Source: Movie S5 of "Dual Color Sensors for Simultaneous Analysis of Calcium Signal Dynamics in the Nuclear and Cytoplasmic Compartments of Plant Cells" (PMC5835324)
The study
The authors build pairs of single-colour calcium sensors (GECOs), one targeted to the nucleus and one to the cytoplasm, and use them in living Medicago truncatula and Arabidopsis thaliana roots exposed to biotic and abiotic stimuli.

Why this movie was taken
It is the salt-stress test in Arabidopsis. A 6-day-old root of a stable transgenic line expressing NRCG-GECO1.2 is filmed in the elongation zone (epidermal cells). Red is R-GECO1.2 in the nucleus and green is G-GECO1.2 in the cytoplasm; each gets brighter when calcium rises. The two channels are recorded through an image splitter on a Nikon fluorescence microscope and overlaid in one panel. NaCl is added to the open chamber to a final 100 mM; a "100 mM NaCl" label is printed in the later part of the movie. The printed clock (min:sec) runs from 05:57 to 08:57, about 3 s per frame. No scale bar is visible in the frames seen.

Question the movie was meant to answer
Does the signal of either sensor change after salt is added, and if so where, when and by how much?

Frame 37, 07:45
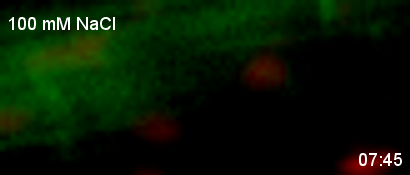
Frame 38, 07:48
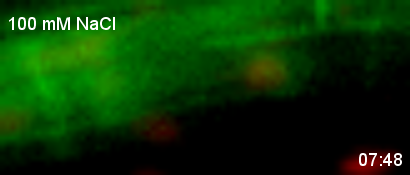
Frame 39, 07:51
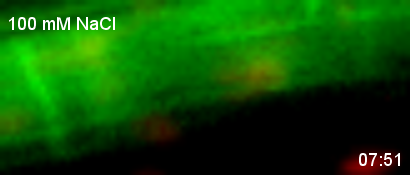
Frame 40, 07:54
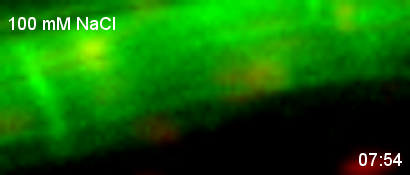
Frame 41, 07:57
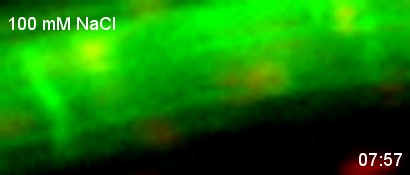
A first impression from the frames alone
Nuclear calcium responds in the reverse order to the cytoplasmic signal across one end wall. Seen: G-GECO1.2 appears first beyond and around the slanting wall, then reaches the rounded nucleus. R-GECO1.2 does the opposite: the rounded nucleus rises steeply at 08:00-08:03, while the nucleus beyond the wall, whose cytoplasm lit earlier, rises only from about 08:09 and peaks by about 08:18 as its cytoplasm empties. Passive entry through nuclear pores with similar rates in both cells should preserve the order. Inference: the nuclear rise may have its own trigger or threshold, such as nuclear-envelope release, or the two nuclei may differ strongly in permeability, buffering or depth. The earlier notes give both lags but do not point out the inversion.

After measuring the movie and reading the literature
One root nucleus lags its neighbours under salt
In one pair of neighbouring root-cell nuclei filmed after salt, green calcium signal rises about 4 seconds earlier around one nucleus, yet that nucleus itself brightens about 10 seconds later than its neighbour; the cause is untested.

What could not be tested comes first. The movie is widefield with no wall stain, so the green light around a nucleus cannot be assigned to its own cell; there are no mutants or blockers; and there is only one salt movie. The finding is one pair of nuclei.

In that pair the reported reversal is there. Green cytoplasmic signal reaches half its rise at 07:46.0 around the left-edge nucleus and 07:49.8 around the rounded one; the nuclei reach half-rise at 08:08.3 and 07:58.7 and peak at 08:18 and 08:06. It holds in 27 of 27 choices of region. The left nucleus's late rise is not green bleeding into red, since it brightens from 52 to 79 while green over it falls from 111 to 37. A neighbouring unresponsive nucleus stays flat, and sideways motion is small, so gain, general focus and exposed area do not account for it.

Three results narrow the claim. Green does not arrive later at the wall: it rises together from the left nucleus, across the wall and well into the rounded nucleus's own cell, and lags only closer to that nucleus. The left nucleus is an outlier: it trails local green by 22.3 s, while six other red bodies trail by 0.5-8.6 s. Five of 14 usable pairs are inverted, four of them contain the left nucleus, and the fifth is inverted by less than a frame. Finally, passive entry is not refuted. A slow filter with a cooperative sensor fits best with a tenfold difference in rate, yet still fits fairly with one shared rate. Only the knee in the left nucleus after 08:06 is missed; it hints at a trigger and no more.

In the cold movie 36 of 46 nuclei respond, and their rise times spread 11.2 s against 1.7 s for nearby green. Long and varied nuclear delays therefore occur with this sensor. But reversed pairs are at chance (21 of 51), and the ten lateral nuclei lean towards keeping order. Green regions there mix cells. This is not a repeat of inversion.

The paper plots one nucleus in Figure 6 and its panels leave out the left nucleus; it leaves diffusion and independent release open. Figure S9 shows only resting localisation. The nearest paper opened showed that nearby root nuclei differ in delay after glutamate. What remains new is one pair with opposite nuclear and green order.

Judgement: the timing is confirmed; the best reading, about even odds, is one nucleus with a long delay. The chief rival, about one in three, is that its green light belongs to another cell layer.

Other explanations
1. Green around L is from overlying or underlying cells and L's own cytoplasm rises later (about 35%, raised because L is the only strong outlier). For: widefield, no sectioning; no step at the wall; other 6 nuclei keep short lags. Against: green near L has a matching file edge and end wall, has no second step near 08:09 and falls as L rises.
2. Focus, exposed area or drift (about 10%). For: drift coincides with L's rise and L is cut by the edge. Against: middle nucleus flat, x nearly fixed, brightness later falls back.
3. Green bleed into red (about 2% for the main rise). Single 470 nm excitation allows some, and may explain the early creep; but L rises as green falls.
4. Other or mixed (about 3%).
Within the best explanation (50%), mechanism not decided: slow entry, buffering or size about 30%; separate nuclear trigger or envelope release about 20%. For a trigger: L's knee and RN's +87 jump in one frame. Against: filtering with a cooperative sensor reproduces most of both curves.

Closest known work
Nearest: PMC3797704 (passages opened). Same: six selected nuclei close together in an Arabidopsis root differ in amplitude and temporal delay after glutamate. Differs: nuclear and cytosolic sensors were in separate lines, so order between compartments in neighbours was not compared; not salt. Left as new: one pair in which nuclear order is opposite to the order of the surrounding green signal.
PMC5835324 (source, opened): delay of one nucleus per stimulus and the diffusion-or-independent debate.
PMC5613247 (passages opened): buffering calcium in one compartment leaves the salt response in the other intact in Arabidopsis roots; cites nuclear delays of seconds to minutes in tobacco cells. No neighbouring-cell order.
PMC6814746 (passages opened): same dual sensor in growing roots, nuclear signals and DMI1; not salt, no neighbour order in the passages read.
PMC4957432 (passages opened): model in which pores couple compartments that can still differ.
Krebs 2012: seen only as a citation.

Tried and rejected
Rejected as cause of L's late rise: bleed, saturation, global focus or gain change, more exposed area.
Went against a broad claim: S5 pairs without L show no inversion longer than one frame; S6 inversions at chance (35 of 66 in the looser set); S6 lateral nuclei lean to preserved order; no timing step at the wall; shared-rate passive model not refuted.
No correlate found for S6 nuclear timing: offset from midline, position, baseline, amplitude.
A rotated registered frame was not used for L because it left residual motion there.
Literature searches found no two-neighbour reversal.

